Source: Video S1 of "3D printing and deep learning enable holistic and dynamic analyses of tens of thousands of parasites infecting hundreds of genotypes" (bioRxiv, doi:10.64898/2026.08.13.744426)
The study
The authors built low-cost 3D-printed imaging machines and deep-learning software to follow individual cyst nematodes (Heterodera schachtii, population Bonn), a root parasite, on whole Arabidopsis thaliana plants of the MAGIC population (527 inbred lines), and to measure nematode number, size, colour and shape over time.

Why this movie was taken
It illustrates the image series collected in the screen. One plant grows in a 5 cm petri dish of KNOP agar; its line is not stated. In the screen, roots were inoculated with about 80 second-stage juveniles after 21-26 days of plant growth, and dishes were imaged about 45-50 times over 86 days. Images are ordinary RGB colour under LED light, with no fluorescent marker. The square QR code identifies the dish. Real images were stitched together and in-between frames generated by software (10x interpolation, 20 fps), so most frames are synthetic and brief blending may be an artefact. No clock or scale bar is described; the exact days shown are not stated.

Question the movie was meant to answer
What changes can be seen in the plant and in the nematodes on its roots over the course of an infection, and when and where in the dish?

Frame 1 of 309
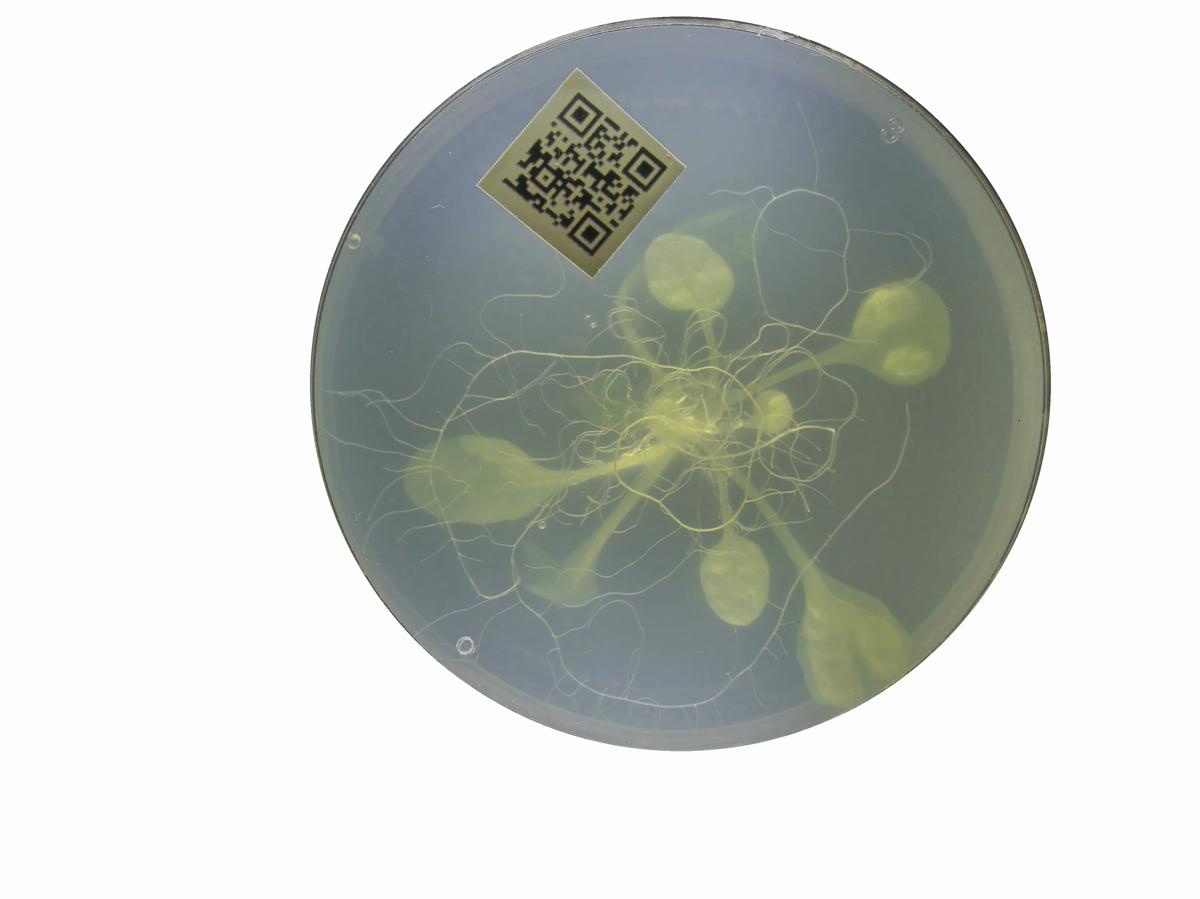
A young Arabidopsis plant and a root parasite, the cyst nematode *Heterodera schachtii*, make up this system. The rosette fixes carbon and exports sugar through the phloem to the roots, and the parasite taps that supply. From other work, second-stage juveniles, thread-like and roughly half a millimetre long, pierce the root, cut through cells to the vascular cylinder and inject effectors that make neighbouring cells fuse into a syncytium, their only food source. Females stay put, swell and burst through the root surface, then die as tanned, egg-filled cysts; males regain a worm shape and leave. The screen asks how host genotype alters the number, size, colour and timing of these visible females.

At present the plant looks healthy and vegetative: several green, long-stalked leaves radiate from the crown, with no flowering stem visible. Roots cross in front of the leaves, so we are probably looking through the agar from below; the paler leaf patches are probably where blades touch it, rather than chlorosis. Pale, branched roots are densest beneath the crown, and a few long ones reach toward the dish edge, leaving much agar unexplored. I see no swollen females or browned roots, which fits a stage before or soon after inoculation, since juveniles inside roots would be hard to resolve here.

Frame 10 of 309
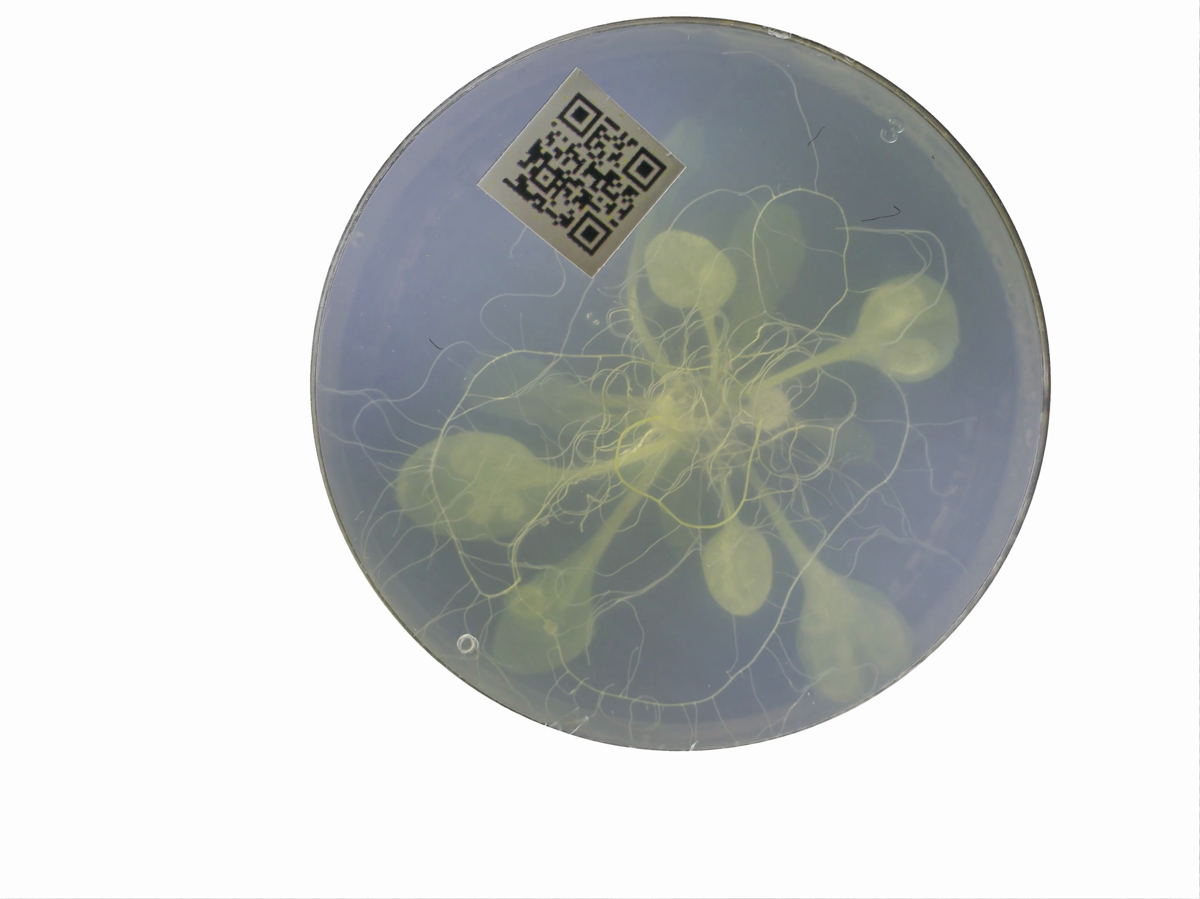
The plant is still investing in both ends of its vascular system, enlarging the shoot that makes sugar and the roots that a nematode could tap. A long root that had stopped short in open agar has extended and curved back toward the crown, and another has run on toward the dish wall. New laterals have emerged along older roots, notably beside the rim. They form when pericycle cells next to the xylem divide, probably driven here by auxin from the shoot and young leaves. New blades appear behind the older leaves and one lower leaf is clearly larger, adding carbon supply. The paler greens match a shift in the whole dish's tint, so they don't indicate chlorosis.

I still see no swollen females. The few thin dark streaks are too long and dark for juveniles, and are probably fibres or marks. In-between frames are software-made, so growth timing within the interval can't be read.

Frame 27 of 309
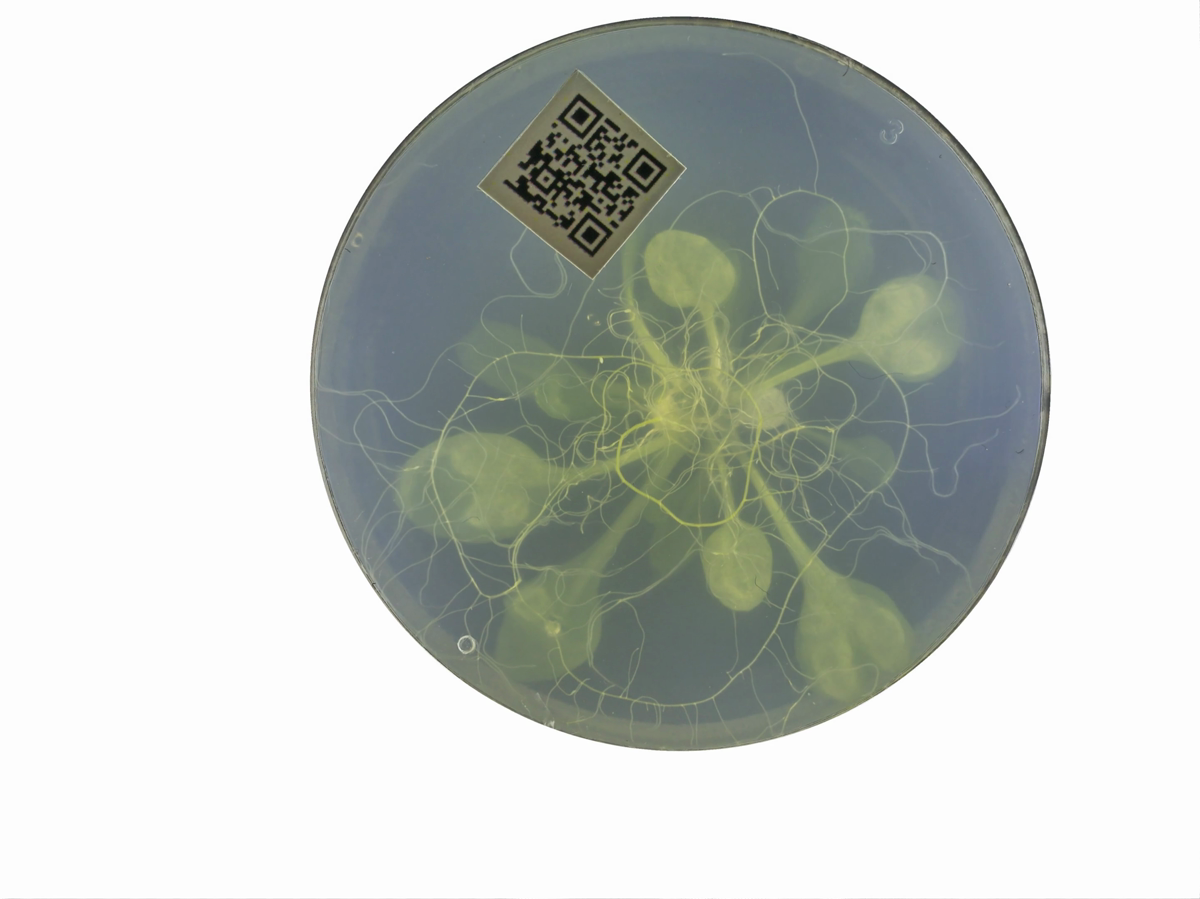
The root tips keep elongating, opening more young tissue to any juvenile searching the agar, since in other work they invade mainly near the tip. On the side of the dish beyond the large looping root, one lateral runs almost to the rim and turns along it, then nearly stops, probably because it met the agar boundary. Another bends back in a hook and keeps lengthening to the end of the interval, so growth has not stalled in general.

In the rosette, leaves lying farther from the agar change position and sharpness more than size. Petiole bending and daily leaf movement could explain this as well as expansion.

The first hints of infection now appear. A pale dot about 0.3 mm long sits on the long root beside the crown, and on a side branch of that root a short stretch has thickened into a spindle. A young nematode and a root segment enlarged around a syncytium would look like this, but a lateral primordium or debris could mimic the dot. I see no flask-shaped female, so infection remains probable rather than proven. The earlier dark streaks have gone while others lie elsewhere, as expected of loose fibres.

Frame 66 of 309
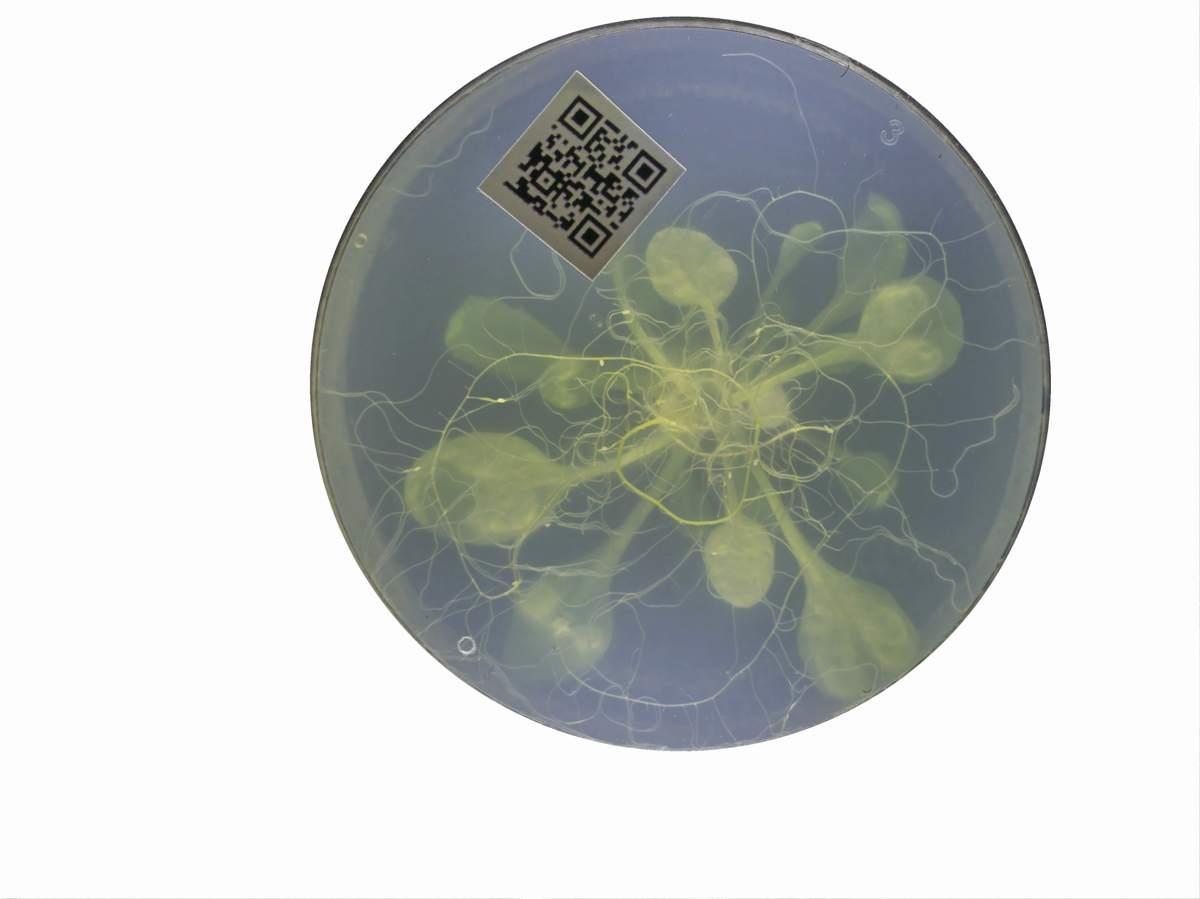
The parasites have probably now established feeding sites, with several juveniles swelling enough to show. The pale dot beside the crown has grown to nearly 0.5 mm without lengthening into a lateral, which favours a nematode over a primordium. An elongated pale body on a side branch of the same root is already distinct before mid-interval, and others appear on nearby roots and over the leaves around the same time. The root next to the elongated body is thickened and yellow, probably where cells have enlarged and fused into its syncytium. From other work, nematodes fatten on syncytium contents drawn from the phloem; young females become flask-shaped and rupture the root cortex. Male juveniles swell too, so sex is uncertain, and I see no tanned cysts.

The host still grows: new fine roots have reached the rim on both sides of the dish, and a small leaf has come into view behind the looping root late in the interval. Another leaf tip sharpened earlier, probably by pressing against the agar. The shoot shows no obvious decline, so the parasites' sugar demand is apparently still tolerable.

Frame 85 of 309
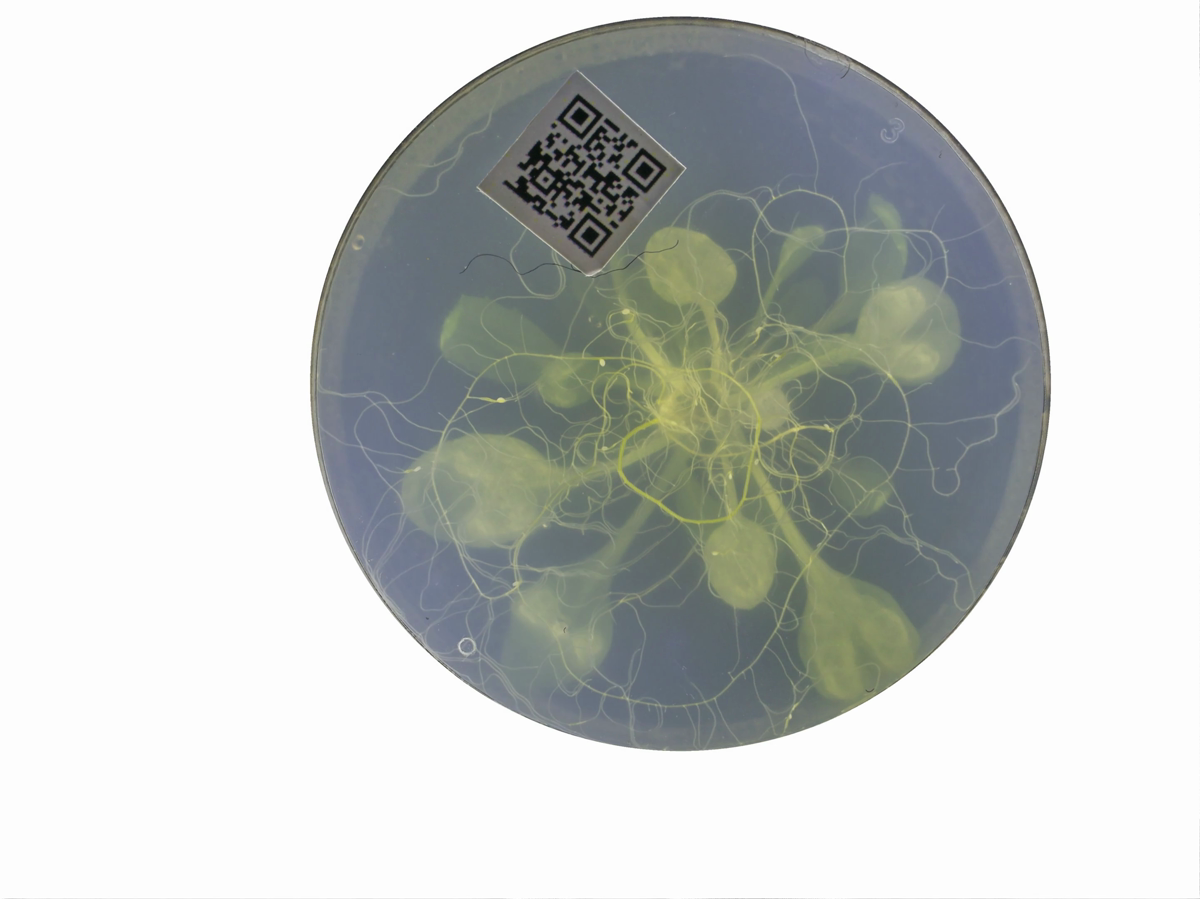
The established nematodes are feeding and slowly swelling in place. The pale body on the long root beside the crown widens by about a quarter, to roughly 0.5 by 0.35 mm, and the elongated one on the side root thickens by a similar proportion, while neither lengthens into a lateral. That is what sedentary nematodes would do: from other work, they lose the use of their body-wall muscles once feeding and depend on one syncytium. A small pale body also appears on a root near the lower rim, beside a thickened yellow stretch, so infection is not confined to the roots around the crown. I see no tanning, so none has visibly become a cyst. Some bodies could still be males, which would later leave.

The host's main roots keep nearly the same layout, so root extension has slowed, probably because many tips have reached the rim. In the shoot, the blade beyond the looping root gains a larger pale patch, probably by pressing more firmly on the agar. The leaves stay green, so the parasites are not visibly starving the plant.

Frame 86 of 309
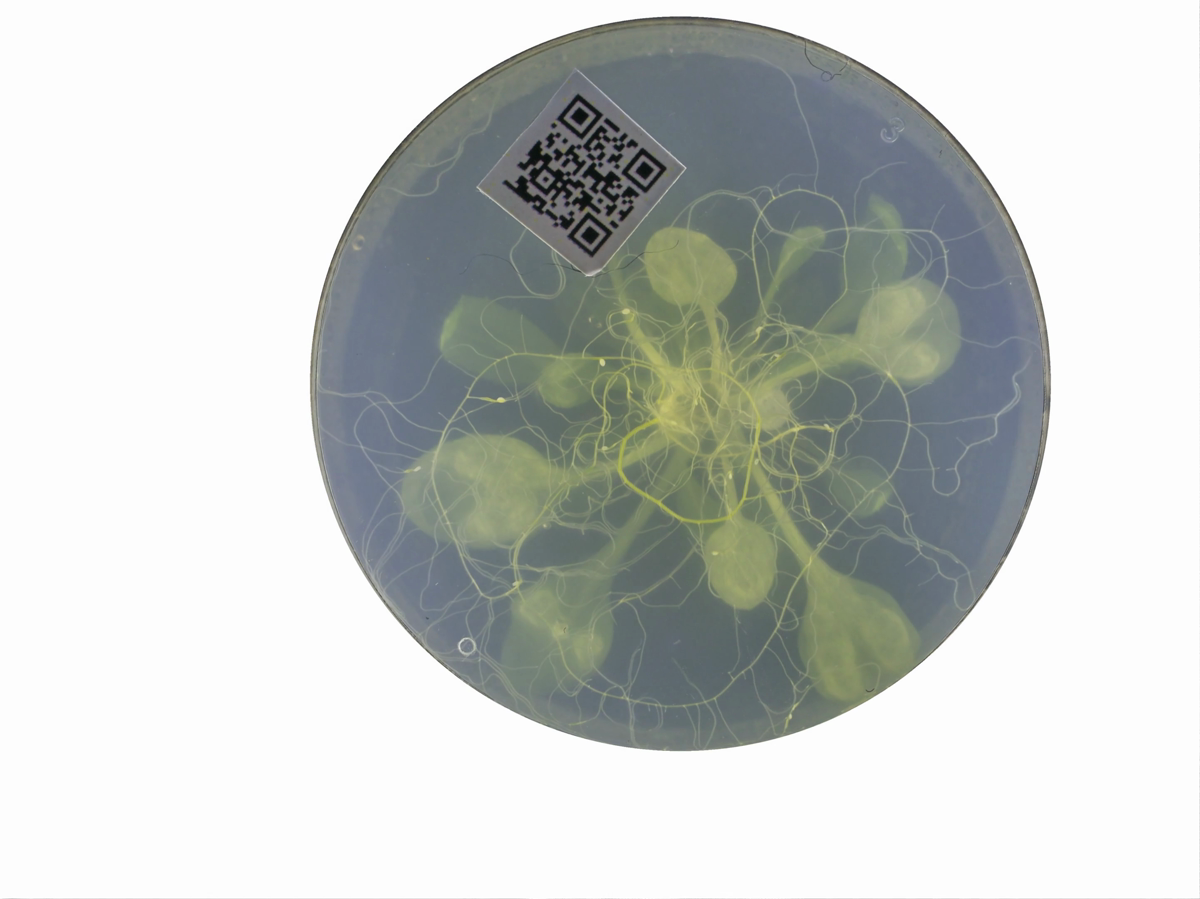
Neither host nor parasite visibly changes over this single step, which is probably a software-made blend covering far less time than a root or nematode needs to grow measurably. The pale, smooth oval bodies near the crown, including those on the long root and beside the thick looping root, keep the same size, place and pale colour. This fits sedentary nematodes still feeding, with no tanning to suggest that a female has died and become a cyst, but one step this short cannot show whether feeding has slowed.

The root tips, laterals and leaf blades also match the previous frame. The slightly greener cast extends across the agar, so it does not indicate a change in leaf chlorophyll, and the fading dark thread over a leaf is probably a fibre rather than a root or worm.

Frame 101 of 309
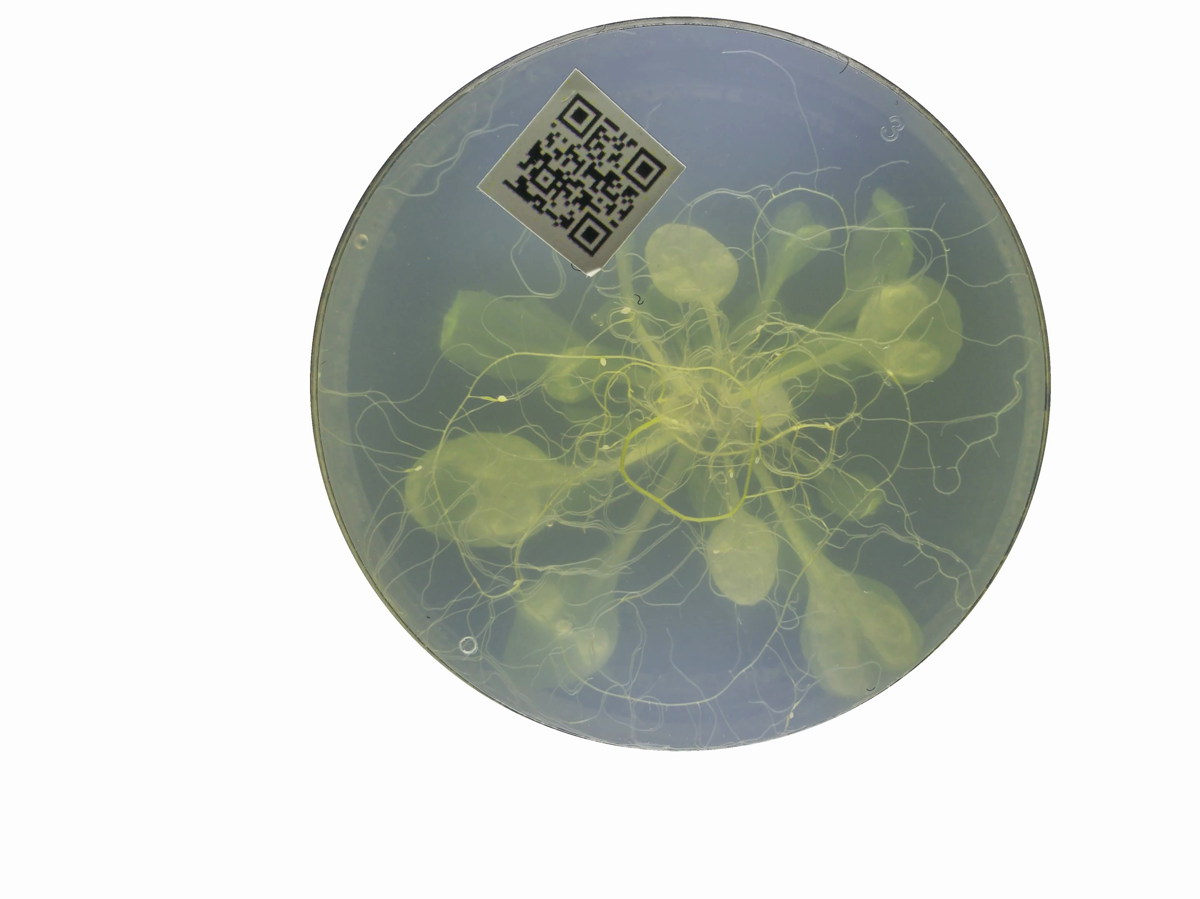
The nematodes keep swelling in place, and the host keeps growing despite them. Scaled to the 5 cm dish, the body on the side root widens from about 0.36 to 0.43 mm while gaining only slightly in length, so it is rounding out from a spindle, as a developing female does when its syncytium supplies it well. The one on the long root beside the crown gains less. Small new bodies are now visible at the edge of the large round leaf on the far side and at the rim, so nematodes are developing at different times and over much of the root system. None has tanned, so I see no sign of cyst formation.

A thin root on the far side of the dish now bends along the rim, and fine roots beside the tag reach farther, so extension has slowed but not stopped. Young blades behind the older leaves look broader, and the small leaf beyond the looping root shows a sharper tip, probably from growth or contact with the agar.

A short dark curl appears near a leaf stalk late on. Its length could suit an adult male, but its darkness suggests a fibre.

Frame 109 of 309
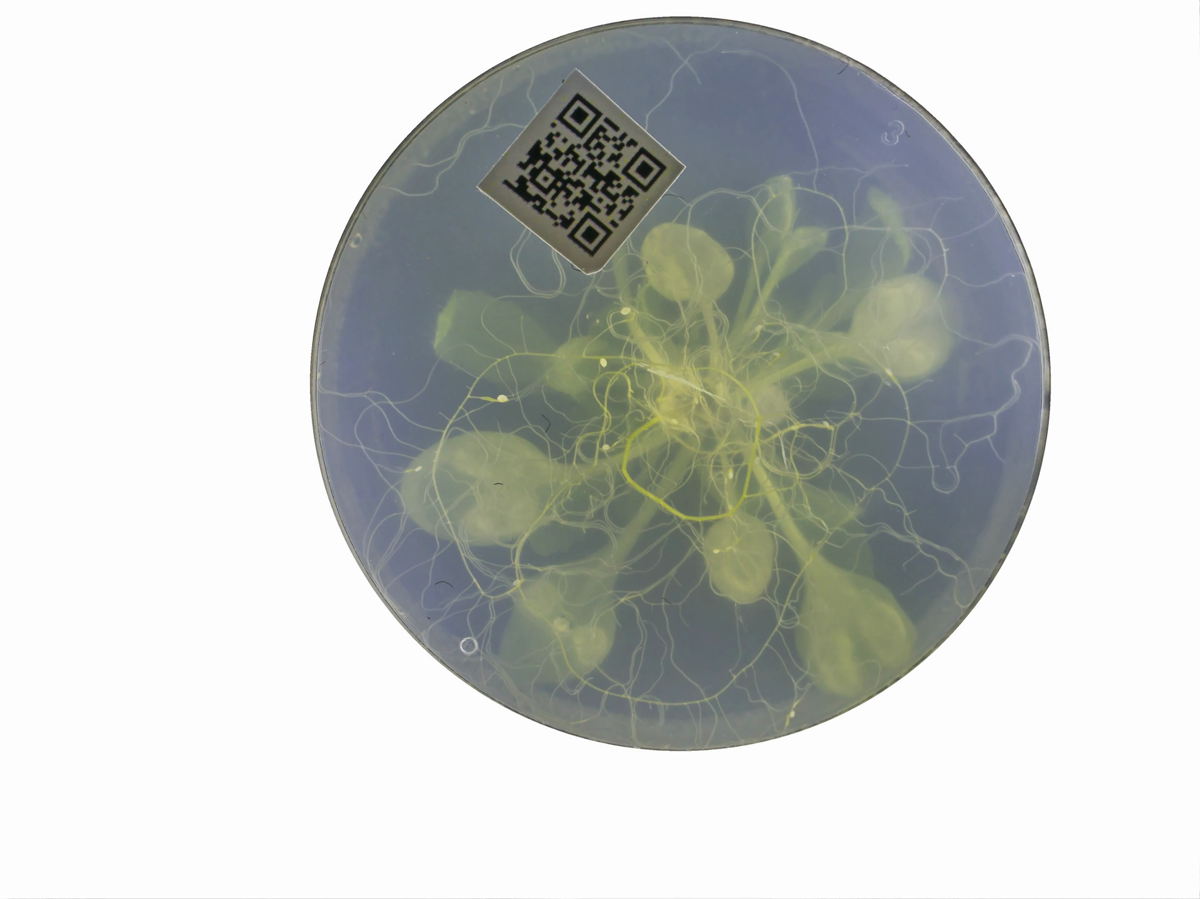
The parasites go through a marked growth step while the host adds shoot and root. The body on the side root grows from about 0.63 by 0.43 to 0.75 by 0.51 mm, and the ones on the long root and beside the crown also fatten. This is probably rapid female growth on a mature syncytium; from other work, these feeding sites are strong sinks for phloem sugar (PMC3883288). All stay pale, so none is dying into a cyst.

A young blade has come into view beside the small leaf beyond the looping root, sharpening mainly in the second half of the interval, so the crown is probably still producing leaves. Near the tag, the long root has extended along the rim and a thin root now crosses the open agar, giving any unestablished juveniles more young tissue.

Other blades shift or narrow, and the small leaf on the far side of the crown loses its crisp tip. That reversal favours agar contact over growth as the cause of its earlier sharpening. One large leaf turns paler and hazier as the whole dish loses its green cast, so this is not evidence of chlorosis. The dark curl has gone while similar ones lie elsewhere, unattached to roots, which strengthens the fibre reading over a wandering male.

